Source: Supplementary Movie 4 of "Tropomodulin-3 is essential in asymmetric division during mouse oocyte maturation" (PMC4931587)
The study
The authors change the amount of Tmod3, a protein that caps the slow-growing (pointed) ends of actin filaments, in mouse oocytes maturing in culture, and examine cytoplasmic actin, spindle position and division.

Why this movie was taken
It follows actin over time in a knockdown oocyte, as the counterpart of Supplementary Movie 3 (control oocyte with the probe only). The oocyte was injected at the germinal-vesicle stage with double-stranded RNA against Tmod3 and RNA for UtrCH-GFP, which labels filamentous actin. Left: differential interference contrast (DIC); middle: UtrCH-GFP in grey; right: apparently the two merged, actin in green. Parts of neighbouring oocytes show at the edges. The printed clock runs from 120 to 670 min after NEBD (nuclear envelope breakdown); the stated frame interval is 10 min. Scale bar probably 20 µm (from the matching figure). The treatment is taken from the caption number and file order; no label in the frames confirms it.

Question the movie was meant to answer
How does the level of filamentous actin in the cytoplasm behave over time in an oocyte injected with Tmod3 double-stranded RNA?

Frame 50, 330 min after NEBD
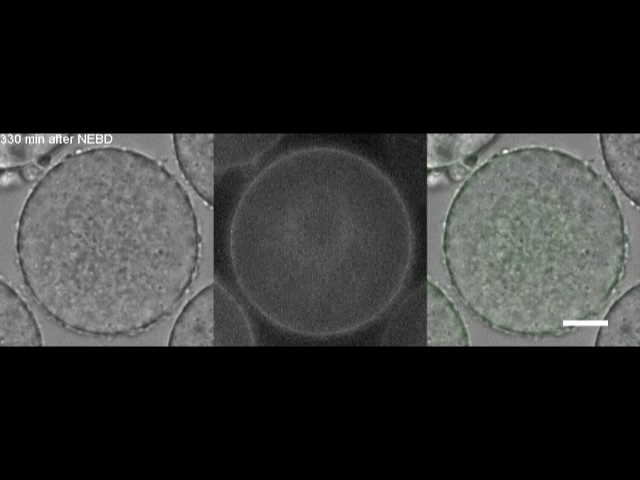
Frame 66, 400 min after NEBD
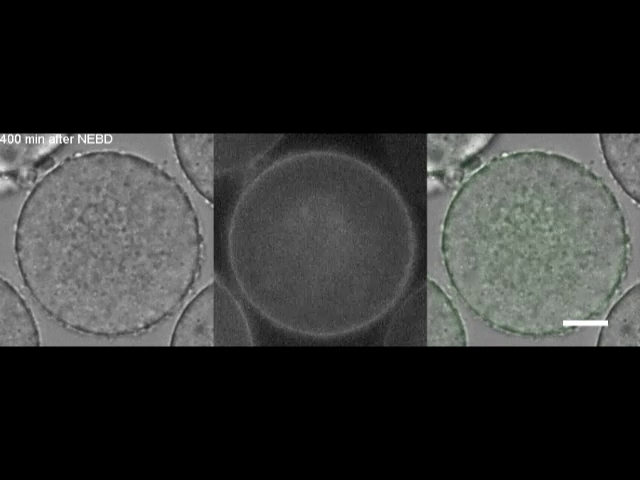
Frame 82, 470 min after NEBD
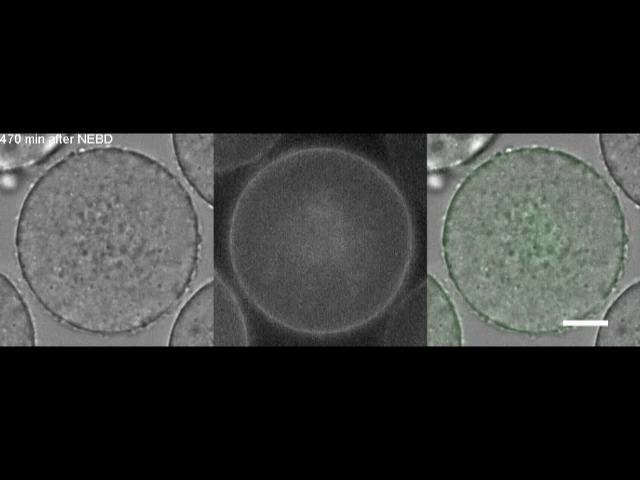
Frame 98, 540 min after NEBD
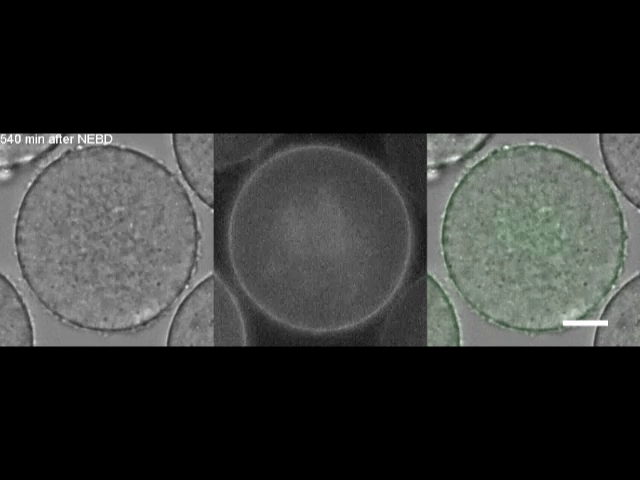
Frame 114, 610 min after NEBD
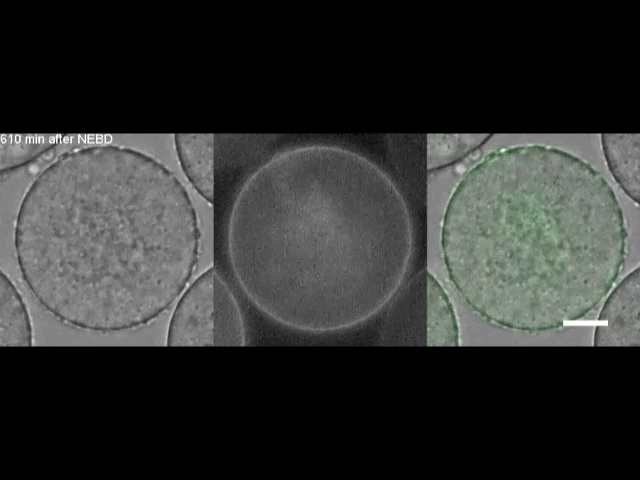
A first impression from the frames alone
Core offset, slit axis, cloud offset and late cortical pocket all lie on the same side, as if one spindle were moving very slowly. Seen: the dim core is displaced a few micrometres to one side of the centre. Its elongation into a slit (about 340-370 min) points roughly toward and away from that side, the cloud that replaces it is offset the same way, and the dim pocket between two bands at 570-600 min opens toward the same stretch of cortex. Established: the meiosis I spindle usually moves along its long axis toward the nearer cortex. Inference: these separate events could be one spindle that kept its direction but took hours longer than the control. That would mean reduced drive with intact polarity, rather than lost orientation. The notes treat the events separately and do not compare their directions. The link is weak because the structure is not followed between about 390 and 560 min.

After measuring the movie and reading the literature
Stalled spindle shadow, then late same-side cortical pocket
In one Tmod3-knockdown mouse egg a dark patch in the actin, possibly the spindle, sat slightly off-centre without moving outward for hours, and a dark pocket with a brighter rim later appeared at the cell edge on roughly the same side; whether the two are one spindle could not be tested.

The meiosis I spindle of a mouse oocyte lies in an actin-poor space walled by brighter actin. In the one control movie that space lengthens into a corridor between two bands, reaches the lower cortex by about 320-380 min, and a polar body forms there near 580 min. The question is whether separate features of one Tmod3-knockdown oocyte are a single spindle moving slowly one way.

First, what could not be tested: there is no DNA or microtubule label, one focal plane, one cell, nothing trackable at 390-490 min, and my planned null for the later trail crashed.

The directional part is roughly right in 1 of 1 cell. The dim core lies 4-6 µm from the centre at 82-103 degrees, its weak elongation at 77-88, the later cloud at 72-91, and the cortical pocket at 108-116. Rotation measured on DIC is within about 6 degrees. Core, slit and cloud share one place and are hardly independent; only the pocket is a separate test, and a random direction would pass within 30 degrees one time in six. The control bands turned 50 degrees, so the mismatch does not exclude one spindle.

The pocket is real: the deepest dip in 4 of 4 time points at 580-610 min, above the earlier maximum in 3 of 4, although dips of 7-8 counts occur at another angle too. A cortical arc 20-29 counts above the median accompanies it and is not the neighbour's membrane. A shape change along that axis is only suggestive, as neighbouring axes vary as well. DIC sharpness is lowest at pocket onset, so a focus contribution is not excluded.

"Very slow" travel is not supported where it can be measured: the core's distance is flat from 160 to 350 min. From 500 min the images show an arch, ring, notch and then bands reaching the cortex. A residual minimum moves from 8 to 15.5 µm and then switches to 33 µm, but similar minima occur elsewhere. A stall with late relocation is my preferred reading, at 0.4; an excursion out of plane or a local cortical event remain open.

The paper's Fig. 3B appears to show the wedge unlabelled; Fig. 3F reports reduced mean distance, without a late rise or direction. Off-centre assembly with straight migration is known, and late movement after failed early migration is known under inhibitors. What is left is a single-cell candidate; it says nothing about knockdown oocytes in general or about cause.

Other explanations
1. Continuous slow travel. For: same side. Against: core distance flat at 4-6 µm for about 200 min. Untested at 390-490 min. Probability 0.1.
2. Spindle left the plane or turned end-on at about 390-490 min. For: single section; slit narrows and fills at 370-400 min. Against: nothing direct. It would make the apparent stall and late speed unreliable. Probability 0.2.
3. Local cortical event (bleb, membrane contraction) unrelated to the spindle. For: the paper reports blebs in 7/38 or 8/38 knockdown oocytes; the arc faces a neighbour. Against: two inward bands link it to the cloud. Probability 0.2.
4. Overlap with the neighbour's cortex. Against: at 590 min signal outside falls to 42 counts while the cortex is 122. Below 0.05.
5. Shading or focus. For: gradient toward about 225 deg from the first frame; DIC sharpness minimum at 550-560 min. Against: core fit includes a plane, cloud was flat-fielded; pocket and arc persist after sharpness recovers. Probability 0.05.
6. Chance same side: a random pocket direction falls within 30 deg of the core direction 17% of the time (arithmetic), so agreement alone is weak and compatible with rival 3.

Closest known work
Nearest: PMC6168559 (opened in passages). After anaphase onset, formin-dependent cytoplasmic actin drives the spindle into the cortex and a protrusion; spindles that underwent anaphase centrally under inhibitors then moved late (17/27 ML-7, 43/64 Y-27632). Same: stall, late move to cortex. Differs: other perturbation, labelled spindles, cytokinesis completed. Left as new: only that one Tmod3-knockdown oocyte may do this with roughly kept direction and no visible polar body.
PMC8077531 (opened in passages): states that the spindle migrates straight along its long axis to the closest cortex, with bias from off-centre assembly. This already predicts agreement of offset, axis and exit side.
PMC7341875 (opened in passages): about 8-fold speed rise just after anaphase onset, blunted by Nampt depletion.
PMC6959240 (opened in passages): FMN2 actin pushing on mitochondria sets direction.
PMC8962687 (opened in passages): LRRK2 depletion lowers cytoplasmic actin and migration fails; no directional result in passages read.
PMC4931587 (source, opened): reduced chromosome migration; no direction.
PMC4383420, PMC11095938: search abstracts only, not opened.

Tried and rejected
A DoG minimum within r<0.45R lost the core after about 380 min and picked opposite-side or edge dips. Ellipse fits after 390 min gave unphysical sizes and were dropped; core and hump amplitudes sat at or near fit bounds, so only positions and axes are used. Structure tensor in the knockdown has low coherence before 300 min (62-86 deg) and turns to 110-140 deg after 400 min, so the axis is not constant throughout. The moment-based control axis was biased across the bands and replaced by the structure tensor. Enclosed-minimum filling was dominated by the dim subcortex and gave no track. The transverse-dip null crashed and was not repeated. Chromatin centroids in Movies 5/6 merge sister masses after anaphase; Movie 6 shows 1-10 µm wandering with no steady direction.

